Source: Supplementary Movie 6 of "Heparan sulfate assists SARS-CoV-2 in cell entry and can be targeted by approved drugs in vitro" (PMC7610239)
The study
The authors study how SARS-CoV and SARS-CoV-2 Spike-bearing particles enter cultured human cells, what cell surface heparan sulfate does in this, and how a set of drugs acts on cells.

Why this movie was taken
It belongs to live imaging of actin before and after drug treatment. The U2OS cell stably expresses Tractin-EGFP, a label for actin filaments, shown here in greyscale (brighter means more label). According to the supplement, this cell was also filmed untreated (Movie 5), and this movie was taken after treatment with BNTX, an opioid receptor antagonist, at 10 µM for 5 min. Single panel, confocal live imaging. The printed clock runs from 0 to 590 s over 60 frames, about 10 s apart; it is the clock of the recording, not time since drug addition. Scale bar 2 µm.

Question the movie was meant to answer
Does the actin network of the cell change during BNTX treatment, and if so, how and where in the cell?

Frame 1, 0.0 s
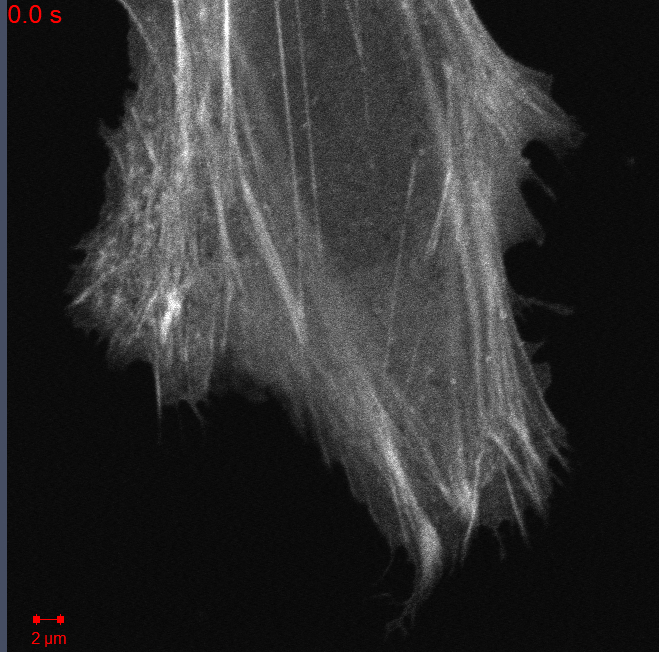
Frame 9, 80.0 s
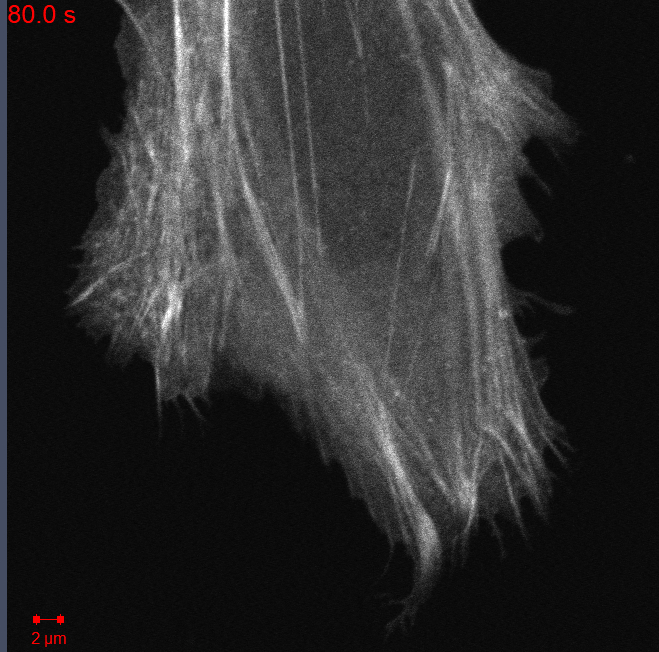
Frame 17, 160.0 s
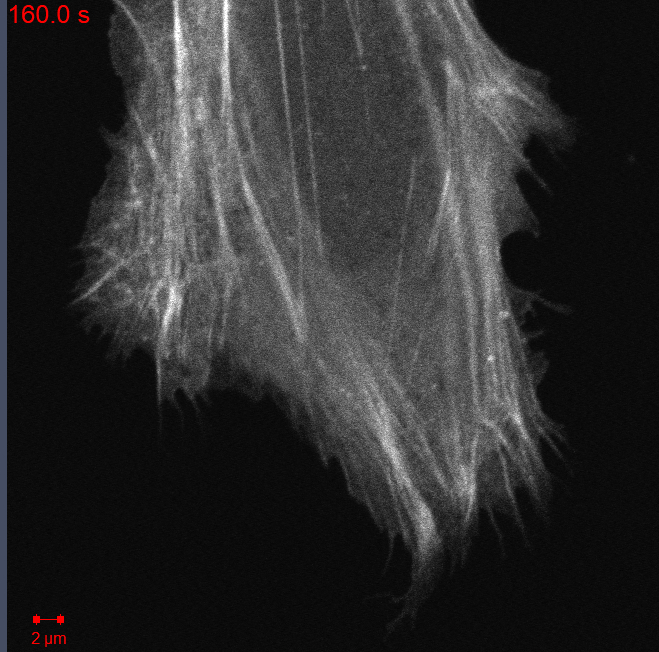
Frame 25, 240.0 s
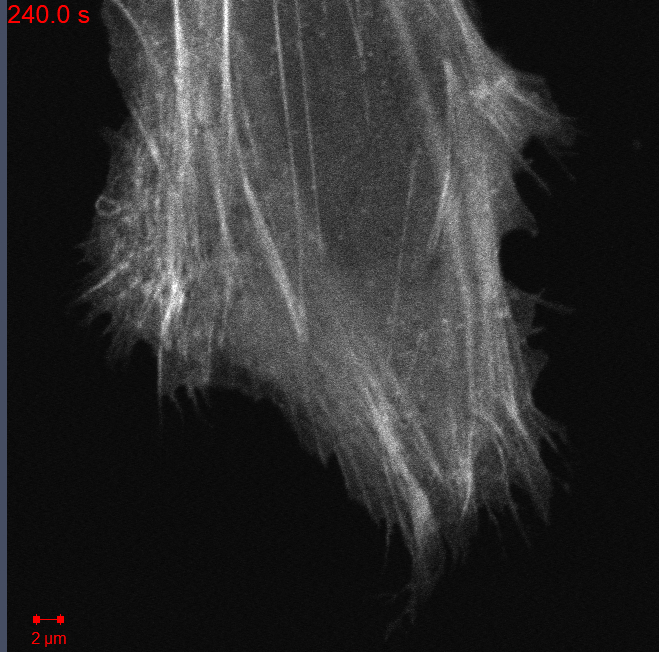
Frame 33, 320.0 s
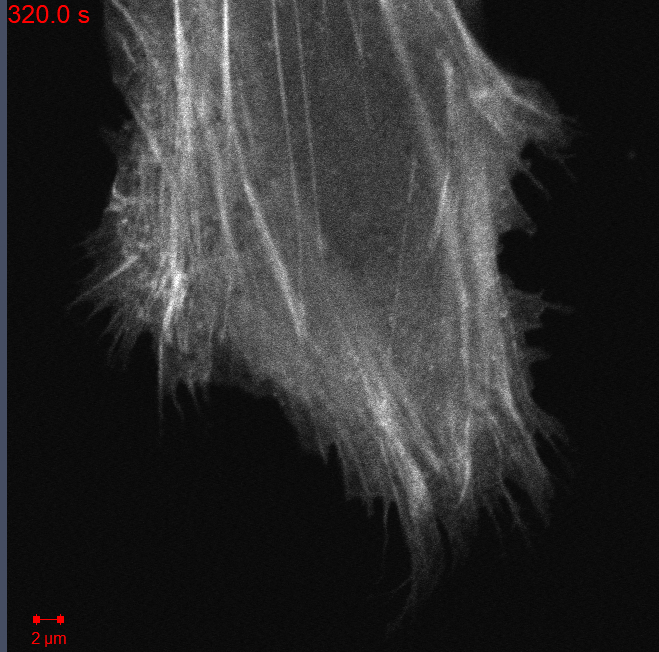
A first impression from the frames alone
Two separate bundle systems around the tail slide inward together while their distal tips stay in place. Seen: the bright end of the hooked bundle moves inward steadily from the start, 6-7 µm in total by the notes. The bright head of the neighbouring spike bundle on the opposite flank also travels inward, by roughly 5 µm by eye. Faint outer strands and the tail tip stay near their original positions. Established: stress fibre ends normally sit at focal adhesions, so sliding with tips left behind suggests partial adhesion release and retraction fibres. Inference: similar motion in two bundles points to a regional cause, such as raised contractility or weakened adhesions across the tail half, and not to one local rupture. The absence of an abrupt snap argues for slippage. The same cell's bundles moved only about 0.3 µm in the untreated movie.

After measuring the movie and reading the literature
Actin cables shorten inward while cell tips stay
In the one cell filmed after BNTX treatment, actin cables near the cell edge moved smoothly inward by several micrometres over ten minutes and shortened as they went, while most of the finest tips of the cell stayed where they were; the cause was not tested.

What could not be tested comes first: there is one BNTX-treated cell (1 of 1), no vehicle movie, no replicate, and no adhesion or myosin marker. Cause and mechanism below are inference.

What is seen is clear. The cell pulls its peripheral actin inward while most of its finest tips stay put. Over 590 s the bright head of the hooked bundle travels 8.6-9.6 µm, the V-shaped node beside it 6.0 µm, and the spike-bundle head on the right flank 6.7-7.1 µm. Backward tracking returns to within about 0.5 µm. Untreated, the same structures move at most 0.4 µm in 290 s. A central strand moves 0.1 µm, so drift is not responsible. Three of four tip regions stay within about 0.6 µm; the fourth recedes 1 µm late. Two small templates on the lower tail and flank moved 4-5 µm when started at frame 1 but under 1 µm when started at frame 31, so parts behind the tips may flow too.

Three details change the reading. This is not sliding of intact cables: displacement falls from 9.6 µm at the hook to 1.6 µm near the centre, and 2 of 2 bundles shorten, 15.2 to 8.1 µm and 15.5 to 10.8 µm. It is not confined to the tail: two left-lobe features also move in, by 2.4-4.5 µm. The speed is not steady: the hook rises from 0.5 to 1.5 µm/min at about 320 s, then slows, without a snap. Hook and node speeds agree (r 0.95), hook and flank less (0.74), flank and lobe hardly (0.21), so a single synchronous trigger is not supported.

The simplest account is that bundle ends slip and the bundles shorten under tension, leaving retraction fibres. Raised tension and weakened anchorage cannot be separated, and sliding adhesions are not excluded. Filament loss from the ends alone does not suffice, since texture inside the bundle moves 6.5 µm; but rising diffuse signal is compatible with some disassembly.

The paper has part of this. Fig. 4g shows this cell with one retracting bundle marked, and the text attributes BNTX's effect to disassembly or blocked assembly. Fig. S3 gives stills only. What is left as new is the numbers, the other bundles, the fixed tips and the shortening. Drug-induced adhesion loss with retraction is already known. This is a measured case of a familiar process, in one cell.

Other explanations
1. Actin disassembly (the authors' reading: disassembly or blocked assembly). Against as sole cause: features inside the bundle travel 6.5 µm. For a contribution: diffuse central signal rises 47 to 57 while whole-frame signal falls about 7%; cell thickening could do the same. About 20% as main cause.
2. Fast elastic recoil after rupture. Against: acceleration over about 5 min, no jump, several regions. About 3%.
3. Ordinary sliding adhesions under the bright heads. Not excluded, no paxillin; differs from the best account only in whether the adhesion travels. About 30% within it. This is one of the first reader's own refuters and remains open.
4. Lost lamellipodial assembly leaving normal retrograde flow uncompensated. For: the ruffling margin of Movie 5 is gone in frame 1. Against: thick bundles moved no more than 0.4 µm beforehand, so anchorage must also change. About 15% as initiating event.
5. Drift, focus, bleaching, thresholds. Central strand 0.1 µm, registration within 0.3 px, sharpness index 0.089 to 0.082, signal loss about 7%. Under 2% for the motion; dimming does affect tip outlines.
6. Phototoxicity or medium exchange. Untested; 290 s of earlier imaging gave no bundle slide. About 20-25%.

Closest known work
Nearest: PMC7610239 (source; figure and passages opened). Same cell, same hooked bundle retracting. Left as new: numbers, the second bundle system and left lobe, mostly fixed tips, and shortening along 2 bundles, in one cell.
PMC6245879 (opened): EE-15-one in MCF-7, live actin/paxillin; adhesions lost, stress fibres severed over 1-1.5 h, cells poorly spread with long protrusions. Same kind (drug-induced anchorage loss and retraction); differs in severing, timescale, drug, cell.
PMC12386929 (opened): U2OS, 3T3, A549; adhesions vanish completely when strong actin inhibitors retract the lamella. Differs: follows adhesions, no BNTX.
PMC3718327 (opened): review listing trailing-edge retraction among stress-fibre functions.
PMC7179212 (opened): BNTX traps thiols as a Michael acceptor; nothing on actin in the passages read.
PMC7373127 (preprint of the source; not opened).
Ten title/abstract searches found no paper on BNTX and bundle contraction; that is weak evidence of absence.

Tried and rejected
Rigid sliding of intact bundles: rejected for 2 of 2 bundles measured. A cause limited to the tail half: not supported, 2 of 2 left-lobe features also converge, although with a different time course. Constant speed: rejected. Drift or focus: rejected. Tail recession of 2.8 µm in the higher-threshold outline: probably dimming, because the lower threshold gives 0.6 µm. Frame-1 templates on lower tail and flank E (4.2, 5.4 µm) conflict with fixed tips; probable tracker capture, unproven. Absolute brightness between Movies 5 and 6 not compared, since gain may differ.

